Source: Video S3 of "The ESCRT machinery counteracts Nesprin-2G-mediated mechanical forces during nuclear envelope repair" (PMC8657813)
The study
The authors film human HT1080 cells whose nuclear envelope ruptures during interphase, and test what the ESCRT-associated protein BROX does in the repair.

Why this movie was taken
It tests how BROX and ESCRT proteins depend on each other. Cells move through silicone microchannels with 4 µm constrictions. All express mCherry-NLS, a nuclear reporter that leaks into the cytoplasm when the envelope ruptures. The other marker is GFP-tagged, siRNA-resistant BROX or GFP-tagged CHMP4B (an ESCRT-III subunit). The file is a series of clips separated by title cards: it opens with a card for GFP-BROX with control siRNA and ends with CHMP4B-GFP in BROX-depleted cells. Clips of GFP-BROX with CHMP7 siRNA and CHMP4B-GFP with control siRNA probably lie between; check the labels. Colours are not stated; probably mCherry red, GFP green and Hoechst-stained DNA blue. By the methods, z-series (1.5 µm steps) were taken every 5 min; no clock is visible in the frames checked. Scale bar 10 µm.

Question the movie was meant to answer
Where are GFP-BROX and CHMP4B-GFP before, during and after a nuclear rupture, and does depleting CHMP7 or BROX, respectively, make any difference?

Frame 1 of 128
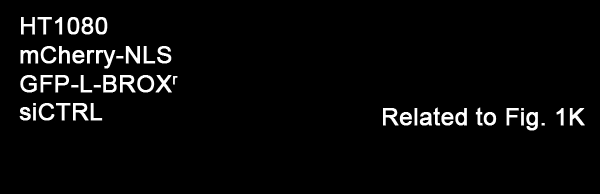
HT1080 fibrosarcoma cells squeezing through a 4 µm constriction must deform the nucleus, their largest and stiffest organelle. In confined cells studied elsewhere, compression raises nuclear pressure, the lamina gives way locally, and the envelope can herniate and tear. Import normally concentrates mCherry-NLS in the nucleus, so a tear should spill it into the cytoplasm, and its return should report that the barrier has resealed and import has resumed.

Repair relies on ESCRT. From other work, CHMP7, normally kept out of the nucleus, meets the inner-membrane protein LEM2 at a breach and nucleates ESCRT-III polymers containing CHMP4B, which help close the hole. BROX has a Bro1 domain that binds CHMP4 proteins and a C-terminal farnesylation motif that favours membrane attachment, so it could plausibly be recruited by the polymer. If so, losing CHMP7 should keep BROX from the rupture, whereas losing BROX might leave CHMP4B recruitment intact; the later clips can test both.

No cell is visible yet, so the state of the envelope is unknown. The card announces the reference condition: siRNA-resistant GFP-BROX with control siRNA, in which CHMP7 should be present and the repair pathway intact.

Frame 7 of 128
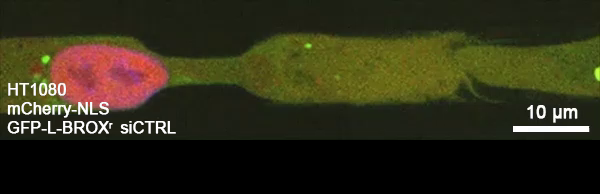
The control cell has pushed cytoplasm through the constriction, but its nucleus is still held at the entrance, its front tapering toward the gap. This is the loading phase: probably actomyosin force drives the stiff nucleus into an opening narrower than itself, so stress should build at its leading tip. The envelope still works as a barrier, because mCherry-NLS is strongly concentrated in the nucleus and thinner only in two patches, probably nucleoli. The faint reporter signal in the cytoplasm could be newly made protein awaiting import or the residue of an earlier leak; one frame cannot tell which.

GFP-BROX is mostly diffuse in the cytoplasm and low in the nucleus. A few bright puncta lie behind the nucleus and beyond the constriction, perhaps endosomes or aggregates. None sits on the nuclear tip, so BROX shows no visible enrichment at the stressed envelope before rupture. A focus appearing there later would therefore represent recruitment.

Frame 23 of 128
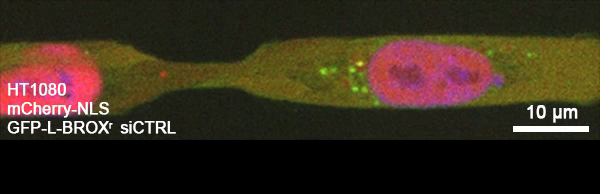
The nucleus has ruptured, recruited BROX and largely resealed while crossing the constriction. Its front entered the gap with mCherry-NLS still inside. Once the nucleus was stretched through the gap, the reporter had drained out, leaving mostly Hoechst-stained DNA, and the cytoplasm had brightened. Probably the compressed, pressurised envelope tore at its leading tip.

At that moment GFP-BROX formed a small arc capping the tip, where none had been before. This is local recruitment, as expected if CHMP4B assembles at the breach, although CHMP4B is not labelled here. The arc had faded by the time the nucleus was through. mCherry-NLS then returned to the nucleus and fell in the cytoplasm, so the barrier holds again and import is refilling it.

A DNA-containing bud persists at the tip with little reporter, probably herniated chromatin. The BROX puncta behind the nucleus travel with it and are probably vesicles unrelated to repair. A second cell's intact nucleus has arrived behind.

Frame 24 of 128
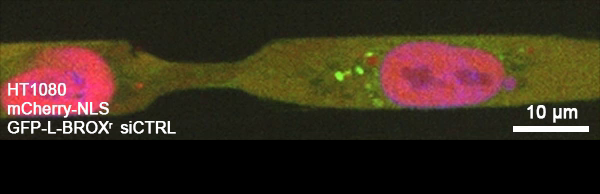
The repaired nucleus is still recovering: mCherry-NLS is a little stronger inside it than one frame ago, probably about 5 minutes earlier, while the cytoplasm stays dim. Import therefore seems to be outpacing any remaining leak. The DNA-containing bud persists at the old rupture site but now looks slightly richer in reporter. If that holds in later frames, the bud is probably enclosed by resealed membrane and connected to the nuclear interior, rather than being bare chromatin open to the cytoplasm. GFP-BROX has not returned to the tip or the bud, which fits transient recruitment. Its bright puncta remain behind the advancing nucleus but have shifted and regrouped, as mobile vesicles would.

The following cell's nucleus has moved closer to the constriction, and its two lobes now meet in a broader, rounded front. It keeps strong mCherry-NLS and shows no BROX focus, so this reshaping has not visibly breached its envelope.

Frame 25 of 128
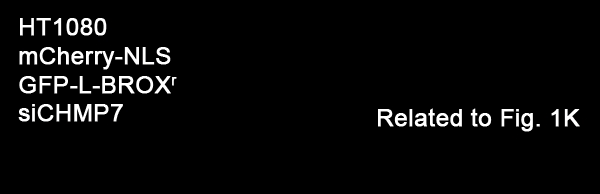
The control cell's record ends with its nucleus refilled with mCherry-NLS and no BROX at the old rupture site; whether the DNA-containing bud is later reabsorbed stays unknown. The card now introduces different cells, in which GFP-BROX is expressed but CHMP7 is targeted by siRNA. No cell is visible yet.

Removing CHMP7 takes away the link thought to start ESCRT-III assembly at LEM2 on torn nuclear membrane. If BROX gets there by binding CHMP4 in that polymer, mCherry-NLS should spill without a GFP-BROX arc at the breach. If an arc still forms, BROX probably has another route, perhaps through its farnesylated tail, or enough CHMP7 survives the knockdown. Because recruitment was brief in the control, sampling about every 5 minutes could miss it.

Missing BROX need not mean a permanent hole: in other work, BAF gathers membrane at ruptures, and losing ESCRT factors often slows resealing rather than abolishing it.

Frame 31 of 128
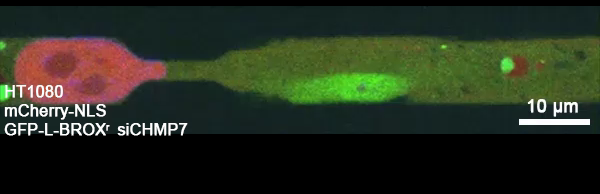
The CHMP7-depleted cell has begun forcing its nucleus into the constriction, and the envelope still holds. The main nuclear body is stalled at the entrance while a narrow nose extends into the gap. That nose carries mCherry-NLS about as strongly as the rest of the nucleus, so it is probably still enclosed by envelope, unlike a reporter-poor chromatin hernia. The cytoplasm holds some diffuse reporter, but without a sharp nuclear loss this could be unimported protein or residue from an earlier leak.

GFP-BROX is diffuse in the cytoplasm, low in the nucleus, and absent from the nose. This matches the control before rupture, so it does not yet test CHMP7 dependence. The large BROX-rich patch along the wall beyond the gap is far from the nucleus and has no nuclear mCherry-NLS pattern; it is possibly part of a neighbouring cell expressing more GFP-BROX, and not repair recruitment. The paired mCherry- and GFP-rich bodies farther ahead are probably vesicles or degradative compartments.

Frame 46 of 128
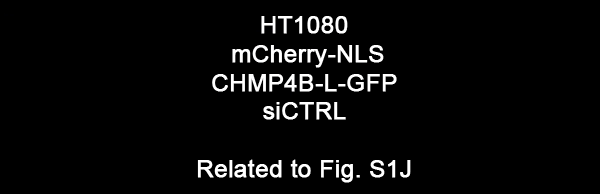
The CHMP7-depleted nucleus ruptured and, as far as these frames show, recruited no BROX to its tip. It lost about a third of its mCherry-NLS while its nose was still partway through the gap, paused for a frame, then lost most of the rest over roughly 10 minutes, leaving mainly Hoechst-stained DNA. No GFP-BROX arc capped the tip then or later, unlike in the control; the BROX-rich compartments stayed behind the nucleus. This supports BROX acting downstream of CHMP7, although a brief focus could fall between samples. The cytoplasm ahead brightened while that behind barely changed until the nucleus had come through, as if the nucleus plugged the channel.

Resealing looks unstable. A DNA-poor bleb at the tip filled with reporter above the cytoplasm's level, suggesting that membrane briefly enclosed it, then emptied within one frame, probably through a second tear. Signal returned to the front lobe and bud as the nucleus slid out. The clip ends with the nucleus just clear of the constriction and about a third of its loss regained, roughly 55 minutes after the first leak. It was squeezed until the last frames, so continuing stress could explain the weak refilling as well as CHMP7 loss.

The new card introduces CHMP4B-GFP with control siRNA, the reference for judging whether CHMP4B needs BROX.

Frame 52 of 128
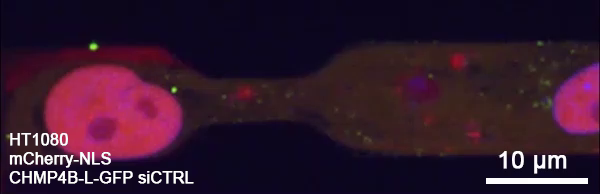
The control nucleus for the CHMP4B test is loaded at the constriction and its envelope still holds. mCherry-NLS is strongly concentrated inside, sparing only two probable nucleoli, while cytoplasm already extends through the gap. The nucleus is broad and rounded, with no nose in the gap yet.

CHMP4B-GFP is diffuse in the cytoplasm, low in the nucleus, and gathered into many small puncta. These are probably endosomes, where ESCRT-III also works, or tagged-protein aggregates. One bright punctum lies just off the nuclear shoulder, but there is no reporter loss to mark a breach, so it should not be counted as repair recruitment. A lasting focus on the tip that coincides with leakage would be.

Another intact nucleus lies beyond the constriction with puncta clustered behind it; whether it shares this cytoplasm is unclear. Between them, a small DNA-containing body holds little reporter, possibly a leaky micronucleus, and shows no CHMP4B enrichment. The reporter-rich strip along the wall probably belongs to a neighbouring cell.

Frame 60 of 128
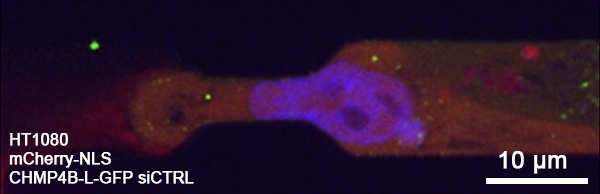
The control nucleus has torn at its leading tip, and CHMP4B has assembled there and largely left again. While a nose pushed slowly into the gap, mCherry-NLS stayed nuclear and no CHMP4B collected on it, so deformation alone did not visibly recruit ESCRT-III. Then the nucleus lost its reporter, and CHMP4B-GFP encircled a small DNA-containing bud at the tip, probably herniated chromatin being wrapped where membrane is closing.

The leak filled the cytoplasm ahead first and reached the rear only later, as expected if the tear faced forward and the nucleus partly plugged the channel. The reporter also stopped at a boundary beyond the gap, so the second nucleus and the small DNA body probably belong to a neighbouring cell.

Only a trace of CHMP4B now remains on the bud, yet the nucleus is still reporter-poor. Assembly therefore fades before refilling is evident, probably because VPS4 dismantles the polymer while import lags; resealing is not yet shown.

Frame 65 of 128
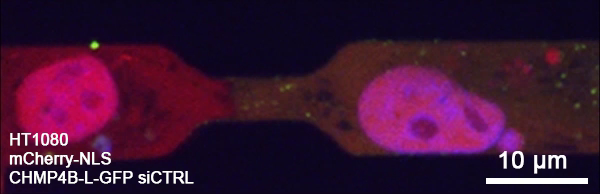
The control nucleus has resealed and is importing again, which frame 60 left unproven. As its rear slipped out of the constriction, mCherry-NLS rose steadily in the nucleus, frame after frame, from about a fifth to about 85% of the lost signal over roughly 25 minutes, with the steps shrinking as the cytoplasm dimmed. That course fits gradual import through a closed envelope. The last faint CHMP4B-GFP puncta left the bud in the first frame or two of this rise and have not come back, so ESCRT-III probably acts briefly to close the hole and is not needed afterward to hold it shut. Release from compression came at the same time and may have helped by lowering nuclear pressure.

The DNA-containing bud now carries the reporter nearly as strongly as the nucleus, so it is probably enclosed by membrane and continuous with the nuclear interior, not exposed chromatin.

The cell is drawing its tail through the gap, CHMP4B puncta still inside. A follower arrives with a reporter-rich nucleus and much reporter in its cytoplasm, from high expression or an earlier leak. The DNA-containing body beside that nucleus has some GFP signal and may be a micronucleus.

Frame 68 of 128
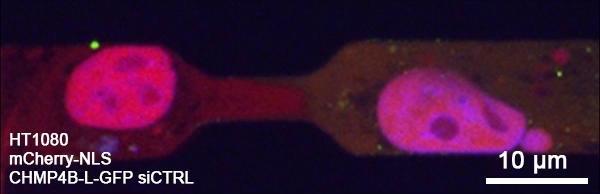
The repaired control nucleus keeps its barrier: over about 15 minutes mCherry-NLS inside rises a little further, to about its level before rupture, and no CHMP4B-GFP returns to the tip. The bud at the old rupture site has rounded up and grown, and it carries reporter nearly as strongly as the nucleus while still holding dense DNA. It is therefore probably herniated chromatin inside a sealed, import-fed bleb joined to the nucleus by a narrow neck. The main body stays tapered toward the bud after leaving the gap, so its deformation relaxes slowly, if at all.

As this cell withdraws its tail, the follower advances a protrusion into the gap and brings its nucleus to the entrance. Its nucleus grows richer in reporter while the surrounding cytoplasm dims, favouring recovery from an earlier leak over simple high expression. It shows little CHMP4B-GFP, so it would be a poor recruitment test. The bright GFP spot at the wall stays fixed as the nucleus slides past, so it is not a repair focus. The nearby DNA body remains reporter-poor and lags behind, as a leaky micronucleus might.

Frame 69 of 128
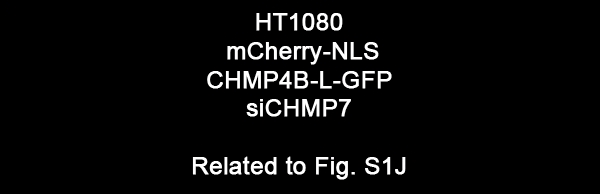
The control CHMP4B record ends with its nucleus refilled and the reporter-filled bud still attached, so the bud's later fate stays unknown, as does whether the follower's nucleus would survive the gap. The card now introduces cells expressing CHMP4B-GFP with CHMP7 targeted by siRNA; no cell is visible yet.

This clip tests the step upstream of BROX. If CHMP7 starts the polymer at the breach, mCherry-NLS should spill without CHMP4B encircling the tip or bud. That would make it more likely that BROX was missing after CHMP7 depletion because its CHMP4B platform never formed. If CHMP4B still gathers, residual CHMP7 or another nucleator, such as ALIX or CHMP6, could be responsible, and BROX's absence would need another explanation.

CHMP4B puncta in the cytoplasm, if endosomal, should largely persist, because ESCRT-III there is usually started without CHMP7. As before, a brief focus could fall between samples.

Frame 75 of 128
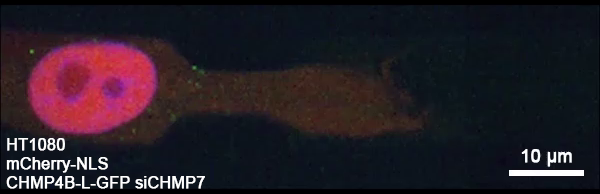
The CHMP7-depleted cell has sent its cytoplasm through the constriction and spread a broad, ragged front beyond it, but its nucleus still waits short of the entrance. That nucleus is a smooth oval about 17 µm long and 12 µm wide in a device with 4 µm gaps, with no nose or hernia, so the squeeze has hardly begun. Its envelope is working as a barrier: mCherry-NLS is strongly concentrated inside, sparing two probable nucleoli, and only weak reporter fills the cytoplasm. CHMP7 loss therefore leaves this uncompressed nucleus visibly closed and importing.

CHMP4B-GFP is dim and diffuse in the cytoplasm, with a few small puncta. Those behind the nucleus are probably endosomal and fit CHMP7-independent assembly; the brightest pair sits against the channel wall at the entrance and could be stuck there. Puncta seem sparser than in the control, perhaps from lower expression. None caps the nuclear front. With expression this low, a weak repair focus could be missed, so its absence after rupture will need cautious reading.

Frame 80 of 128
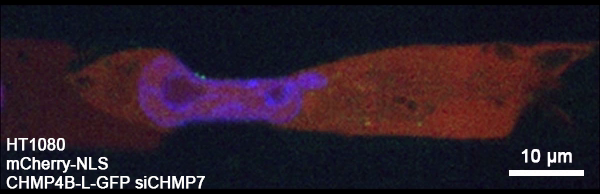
The CHMP7-depleted nucleus has torn at its leading tip, and no CHMP4B-GFP has gathered there. The oval nucleus first slid to the entrance, then pushed a nose into the gap with mCherry-NLS still inside. A small reporter-filled, DNA-poor bleb then swelled from the nose, probably nuclear membrane ballooning with nucleoplasm through a weak spot in the lamina. By the next frame the bleb had gone, probably burst, and DNA bulged from the tip. Most of the reporter had left the nucleus, and the cytoplasm had brightened both ahead and behind.

This is the stage at which CHMP4B encircled the bud in the control. Its absence supports CHMP7 starting the polymer, and makes it likelier that BROX lacked a platform, though low expression and sparse sampling leave room for a missed focus. The bright puncta at the entrance stay fixed at the wall as the nucleus passes and were there before rupture, so they are not repair recruitment. Resealing has yet to be tested.

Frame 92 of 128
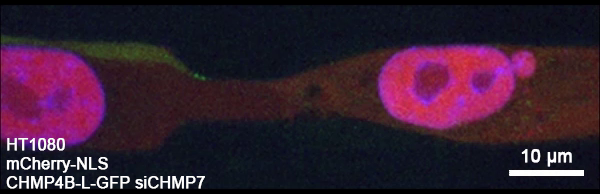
The CHMP7-depleted nucleus has resealed without a visible CHMP4B ring at the breach, though not smoothly. It began regaining mCherry-NLS while its rear was still leaving the constriction and won back nearly half of the loss within about 20 minutes. Nucleus and bud then dimmed by about a tenth, and more DNA moved into the bud, possibly because of a brief second leak. Refilling resumed as the cytoplasm dimmed, so import now outpaces any leak. The nucleus reached about 90% of its recovery roughly 55 minutes after rupture, against roughly 40 in the control, and the setback accounts for most of that difference. The bud is reporter-rich again, so it is probably enclosed.

CHMP4B-GFP neither capped the tip nor encircled the bud; one faint punctum sat at the bud's neck in a single frame, no brighter than puncta elsewhere in the cytoplasm. ESCRT-III therefore probably stabilises or modestly speeds closure, while BAF-guided membrane, release from compression or residual CHMP7 could finish it; one cell per condition cannot settle this.

The bright wall puncta stayed after this cell's tail had passed, so they do not belong to it. The follower's intact nucleus has reached the entrance.

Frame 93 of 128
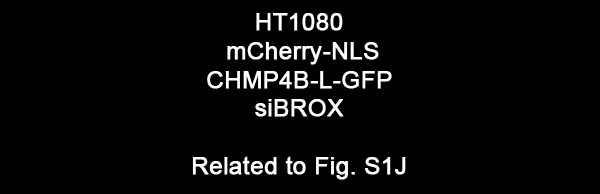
The CHMP7-depleted cell's record ends with its nucleus rounded beyond the constriction, refilled with mCherry-NLS, and still carrying a reporter-rich bud at its tip. The barrier had therefore recovered without visible CHMP4B, but the bud's fate and the following nucleus's passage stay unknown.

The card introduces the reciprocal test, CHMP4B-GFP in cells treated with BROX siRNA; no cell is visible yet. CHMP7 should be present here, so if BROX only follows the polymer, CHMP4B should still encircle the torn tip or bud as mCherry-NLS spills, then leave. A weak or absent focus would instead suggest that BROX helps build or stabilise ESCRT-III, as other Bro1-domain proteins such as ALIX can. A focus that lingers could mean slower disassembly or continued tearing.

CHMP4B recruitment and resealing must be judged separately: BROX could be dispensable for assembling the polymer yet needed for a later repair step. Residual BROX and sparse sampling remain caveats.

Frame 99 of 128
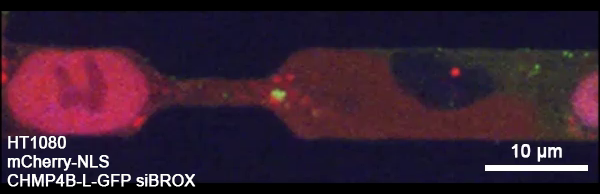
The BROX-depleted cell is at the loading stage. Its cytoplasm has passed through the constriction and fills the channel beyond, while the nucleus, an oval about 14 µm long, waits at the entrance with no nose or bud. The envelope still works as a barrier: mCherry-NLS is strongly concentrated inside, sparing only a branched region that is probably nucleoli. Losing BROX therefore does not visibly open this nucleus before the squeeze. The cytoplasm does hold some reporter, which could be unimported protein or residue of an earlier leak.

CHMP4B-GFP is weak and diffuse in this cytoplasm and does not cap the nuclear front. A bright CHMP4B cluster at the far mouth of the gap, among reporter-positive bodies, lies well ahead of the intact nucleus; it is probably endosomal or aggregated, or stuck to the wall, and must not later be mistaken for repair recruitment. The more GFP-rich cytoplasm farther ahead, past a cell-free gap, probably belongs to a neighbour whose reporter-rich nucleus is just in view.

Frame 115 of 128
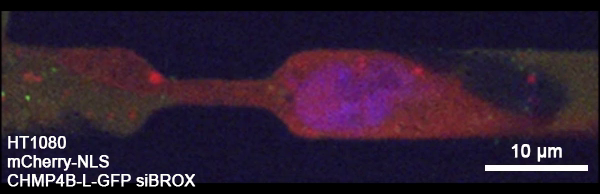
The BROX-depleted nucleus has ruptured at its leading end, recruited CHMP4B and cleared the constriction, but its barrier has barely begun to recover. It held mCherry-NLS while its nose lengthened slowly in the gap. As the reporter drained out, CHMP4B-GFP formed a bright ring about 3 µm long around the nuclear tip, where none had been one frame earlier. The ring stood about eightfold above the diffuse cytoplasm, as in the control, and had gone by the next frame. CHMP4B therefore assembles at the breach despite BROX siRNA, which argues that its recruitment does not need BROX, if the knockdown worked.

Lasting closure did not follow promptly. A reporter-filled bleb stood at the tip one frame after rupture, then emptied, probably through a second leak, and a DNA-containing bud took its place. The nucleus stayed no brighter than the cytoplasm ahead for about 25 minutes, still squeezed, and regained only a little reporter once freed. The cytoplasm ahead brightened first and the trailing cytoplasm mainly when the nucleus left the gap, again fitting a forward tear with the nucleus acting as a plug. The CHMP4B cluster seen beyond the gap at the start had moved off before rupture, so it was probably endosomal or aggregated and unrelated to the ring.

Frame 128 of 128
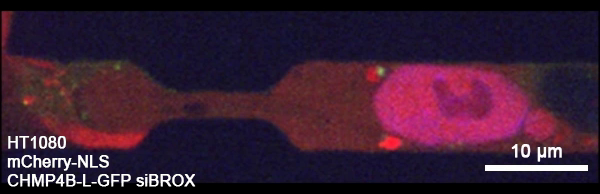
The BROX-depleted nucleus has resealed, settling what frame 115 left unproven. mCherry-NLS clearly exceeded the cytoplasm within about 20 minutes and kept climbing over the rest of this roughly 65-minute stretch while the cytoplasm behind it changed little and that ahead dimmed, so import is drawing back leaked reporter. The nucleoli again stand out as reporter-poor, and the lobed nucleus has relaxed into a smooth oval. The bud at its leading tip is now rounded and reporter-rich, probably sealed and continuous with the nuclear interior. CHMP4B-GFP has not returned to the tip or bud; the late punctum beside a reporter-rich body behind the nucleus is probably endosomal.

The nucleus regained about 90% of its loss some 80 minutes after rupture, against roughly 40 in the control, because refilling both started later and rose more slowly. Since CHMP4B had come and gone normally at the breach, BROX may matter for a step after ESCRT-III assembly, perhaps by easing cytoskeletal pull on the envelope: other work links BROX to the nuclear anchor nesprin-2 (PMC12715200). This nucleus also stayed in the gap longer after tearing, and one cell cannot separate the two. BROX's recruitment looks CHMP7-dependent, whereas CHMP4B's does not visibly depend on BROX.

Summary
The HT1080 nucleus keeps mCherry-NLS inside by import across an intact envelope. Squeezing it through a 4 µm gap tears the envelope, probably at the leading tip, and reporter spills until the hole closes and import draws it back. Times assume about 5 minutes per frame.

With control siRNA, GFP-BROX was absent from the loaded tip (frame 7), capped it as the reporter leaked (frames 16-18), and had gone as the nucleus refilled (frames 20-24). CHMP4B-GFP likewise gathered at the torn tip, encircled its DNA bud (frames 58-59) and had dwindled to a trace by frame 60; the nucleus then refilled steadily, to about 90% roughly 40 minutes after rupture. With CHMP7 depleted, neither protein formed a ring or cap (frames 31-45 and 75-92). One nucleus had regained about a third of its loss when its clip ended; the other had a setback and took roughly 55 minutes. With BROX depleted, CHMP4B still ringed the tip at rupture (frame 109) and left within a frame, but recovery took roughly 80 minutes. ESCRT-III thus probably hastens or stabilises closure, which can finish without visible CHMP4B.

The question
Largely answered for these cells. Before rupture, both proteins are diffuse or in puncta, without nuclear-tip enrichment (frames 7, 52). In controls, both gather at the tear during leakage and leave as the nucleus recovers (BROX frames 16-18, a trace at 19; CHMP4B frames 58-60, with faint puncta at 61). CHMP7 depletion removes visible BROX recruitment (frames 34-45), and an additional clip shows the same for CHMP4B (frames 80-92), supporting CHMP7 upstream of both. BROX depletion does not prevent CHMP4B recruitment: the ring at frame 109 stands about as far above the cytoplasm as the control's at frame 59 and is similarly brief. There is one ruptured cell per condition, knockdown is not shown, and foci lasting one to three frames could be missed elsewhere.

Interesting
First, the BROX-depleted nucleus stayed reporter-poor for about 25 minutes after CHMP4B had come and gone (frames 109-114), whereas the control began refilling within about 10. BROX may therefore act after ESCRT-III assembly. Confidence is low, because this nucleus was also squeezed longer after tearing. Timing closure in many cells matched for time in the gap, with BROX rescue, would test it.

Second, buds at old rupture sites outlast repair and become reporter-rich (frames 65, 92, 128). They are probably sealed, lamina-poor herniations joined to the nucleus, and could be weak points at the next squeeze. Persistence is clear; their structure is a guess. Lamin and BAF imaging, photobleaching across the neck and a second constriction would test this.

Third, both CHMP7-depleted nuclei formed a reporter-filled bleb that emptied, and one dimmed again during recovery (frames 39-40, 79-80, 85-86). Repeated tearing might follow from weak closure, but a bleb also filled and emptied after BROX depletion (frames 110-111), so confidence in a CHMP7-specific effect is low. Faster imaging of many cells, with CHMP7 rescue, would test it.

Fourth, leaked reporter brightened the cytoplasm ahead before the rear in three clips (frames 36-44, 58-60, 109-115). The nucleus may act as a plug that briefly separates the two compartments; moderate confidence. Photoactivating a cytosolic tracer ahead of a wedged, intact nucleus would test this.

